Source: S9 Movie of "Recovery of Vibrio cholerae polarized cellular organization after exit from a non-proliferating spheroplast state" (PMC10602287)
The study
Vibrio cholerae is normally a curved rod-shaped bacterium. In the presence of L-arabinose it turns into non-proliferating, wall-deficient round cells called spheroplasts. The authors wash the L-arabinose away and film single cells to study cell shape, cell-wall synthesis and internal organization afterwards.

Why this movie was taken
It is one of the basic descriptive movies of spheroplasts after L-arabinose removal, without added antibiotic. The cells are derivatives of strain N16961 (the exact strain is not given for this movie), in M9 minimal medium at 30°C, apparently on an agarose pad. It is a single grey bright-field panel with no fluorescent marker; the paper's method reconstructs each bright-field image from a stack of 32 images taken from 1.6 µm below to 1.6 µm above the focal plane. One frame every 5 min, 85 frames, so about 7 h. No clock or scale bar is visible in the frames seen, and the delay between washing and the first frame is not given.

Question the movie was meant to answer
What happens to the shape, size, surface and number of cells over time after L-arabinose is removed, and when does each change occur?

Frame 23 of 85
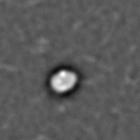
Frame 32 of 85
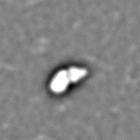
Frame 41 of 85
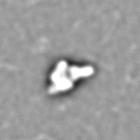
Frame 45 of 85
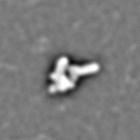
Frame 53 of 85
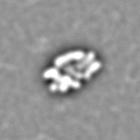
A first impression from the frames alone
The larger lobe becomes patchy inside before its outline breaks into arms, as if cytoplasm were reshaping or retracting inside an older envelope. Frames: the lobe is uniformly bright at frame 32. By frame 34 a bright knob and a bright lower cap are separated by a greyer zone within a mostly smooth outline. At frames 37-39 the grey zone spreads and darkens toward the boundary, and by frame 44 a dark hole lies there with rod-width parts around it. The narrow wedge arm looks as bright as, or brighter than, the much wider lobe. Inference: the inner membrane and cytoplasm may subdivide or retract first, leaving widened periplasm, with the outer envelope following later. Alternatives are thin or dilute cytoplasm, uneven height, internal septa, or the focal-stack reconstruction. The notes left the patchiness unexplained.

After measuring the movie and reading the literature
Grey patch starts at the first boundary
In one round cholera bacterium regrowing into rods, a grey patch really appears in the larger half, but it starts at the boundary already dividing the cell, and although a gap opening between growing arms is the likeliest cause, this movie has no marker to prove it.

The deciding test is missing. S9 has no fluorescent marker, nor do the other two movies of its class, so whether the grey zone is periplasm, cytoplasm or outside space cannot be settled here.

Bacteria that have lost their wall must rebuild a rod from a sphere. In S9 one sphere elongates, a boundary splits it, and arms sprout. The first reader saw the larger lobe turn patchy and proposed that cytoplasm withdraws inside an older envelope.

The patch is real in this one cell, but its story changes. The "uniform" lobe at frame 32 is clipped white (196 pixels, against 12 at frame 30), and frames 28-30 are already mottled. A grey core with a bright rim is there from frame 1. What is new is a dip at the boundary, from 98 above background at frame 28 to 61 at 33, about 28 at 35-37, below zero at 44 and -124 at 48, with a reversal at 39. The knob pushes outward during the same frames, so greying does not clearly come before outline change.

Marked movies of other recovery classes give indirect help, one cell each. In S2, engulfed periplasm is dark and strongly red (234-249). In S1, a notch between branches becomes an enclosed hole with red near background. In S5, the two darkest holes have only cell-level red. These favour a gap between arms.

Several measurements go against that. The S9 hole is first seen already enclosed. S8 and S10, the same class, do not repeat it: 0 of 2. One S5 hole beside the red crescent carried more red than the cell (68 against 37). In the S1 interior spot, GFP is only 7-25% below its dimmer neighbour, so it does not show that cytoplasm leaves. Most dye is trapped in one vesicle or crescent.

Greyness alone is a poor guide: in wide bodies of S1 and early S2 the greyest core holds the most GFP. This cannot explain the S9 waist, which is narrower than the brighter cap.

The paper says this class shows no periplasmic excess and has early divisions and branches; it does not describe the patch in what I read. The nearest opened paper reports E. coli cytoplasm dividing inside an intact outer membrane, so even the bolder reading has a precedent.

I put a widening cleft at about 60% and the first reader's retraction at about 20%. The interest is low.

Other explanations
(a) First reader: cytoplasm retracts or subdivides inside an older envelope, widening the periplasm. About 20%. For: the hole appears already enclosed; dark spots in S2 are periplasm; E. coli cytoplasm can divide inside an intact outer membrane. Against: start at the boundary and simultaneous outline change; no strong red in the S1 holes or the two darkest S5 holes; the authors detected no periplasmic excess in S9's class.
(b) Optical effect of the reconstruction in a thick cytoplasm-filled body. About 10% for the whole effect, though likely part of the baseline mottling. For: S1 f45, wide-body core is greyest and richest in GFP (BF 58 to 40 while GFP rises 154 to 192, r = -0.55); same sign in early S2. Against: the S9 waist (12-13 px) is narrower than the brighter cap (17 px), and the dip goes below background.
(c) Septa with no gap yet, or dilute cytoplasm. About 10%. Not excluded without a membrane dye; less natural for the later hole below background.

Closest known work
Nearest opened: PMC7991099. E. coli spheres with vast periplasm: after drug removal the cytoplasm divides into small portions while the outer membrane stays intact (its authors do not exclude an outer membrane around the portions). Same: subdivision before an outer outline follows, as the first reader proposed. Differs: E. coli, antibiotic, 1.1 µm ceiling, large visible periplasm.
PMC10602287 (opened; source): same cells; reports early division, branching and engulfed periplasm, not this grey zone.
PMC6463199 (opened): E. coli giant protoplasts recover by rod-like, amorphous or multi-pole division; no grey zone in the passages read.
PMC3989771 (search result only): shape needs no pre-existing template.
Left as new: only the timing and boundary origin of the grey zone in one cell.

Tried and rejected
Core variation as a patchiness score: rises to 0.3-0.42 at f35-39 mainly because the cleft lies inside the filled mask; not used. Thickness alone as the explanation: rejected, as the grey waist is narrower than the bright cap. First S1 spot search mostly locked onto the cell edge and was discarded; a check redid it, with f60-68 still near the edge. My earlier statement that the S1 spot loses GFP (216 to 98) was too strong: the ridge above falls too (242 to 120) and the ridge below is near clipping, so cytoplasm exclusion there is unproven. Part of a check crashed and was redone in checks. No repeated frames flagged.

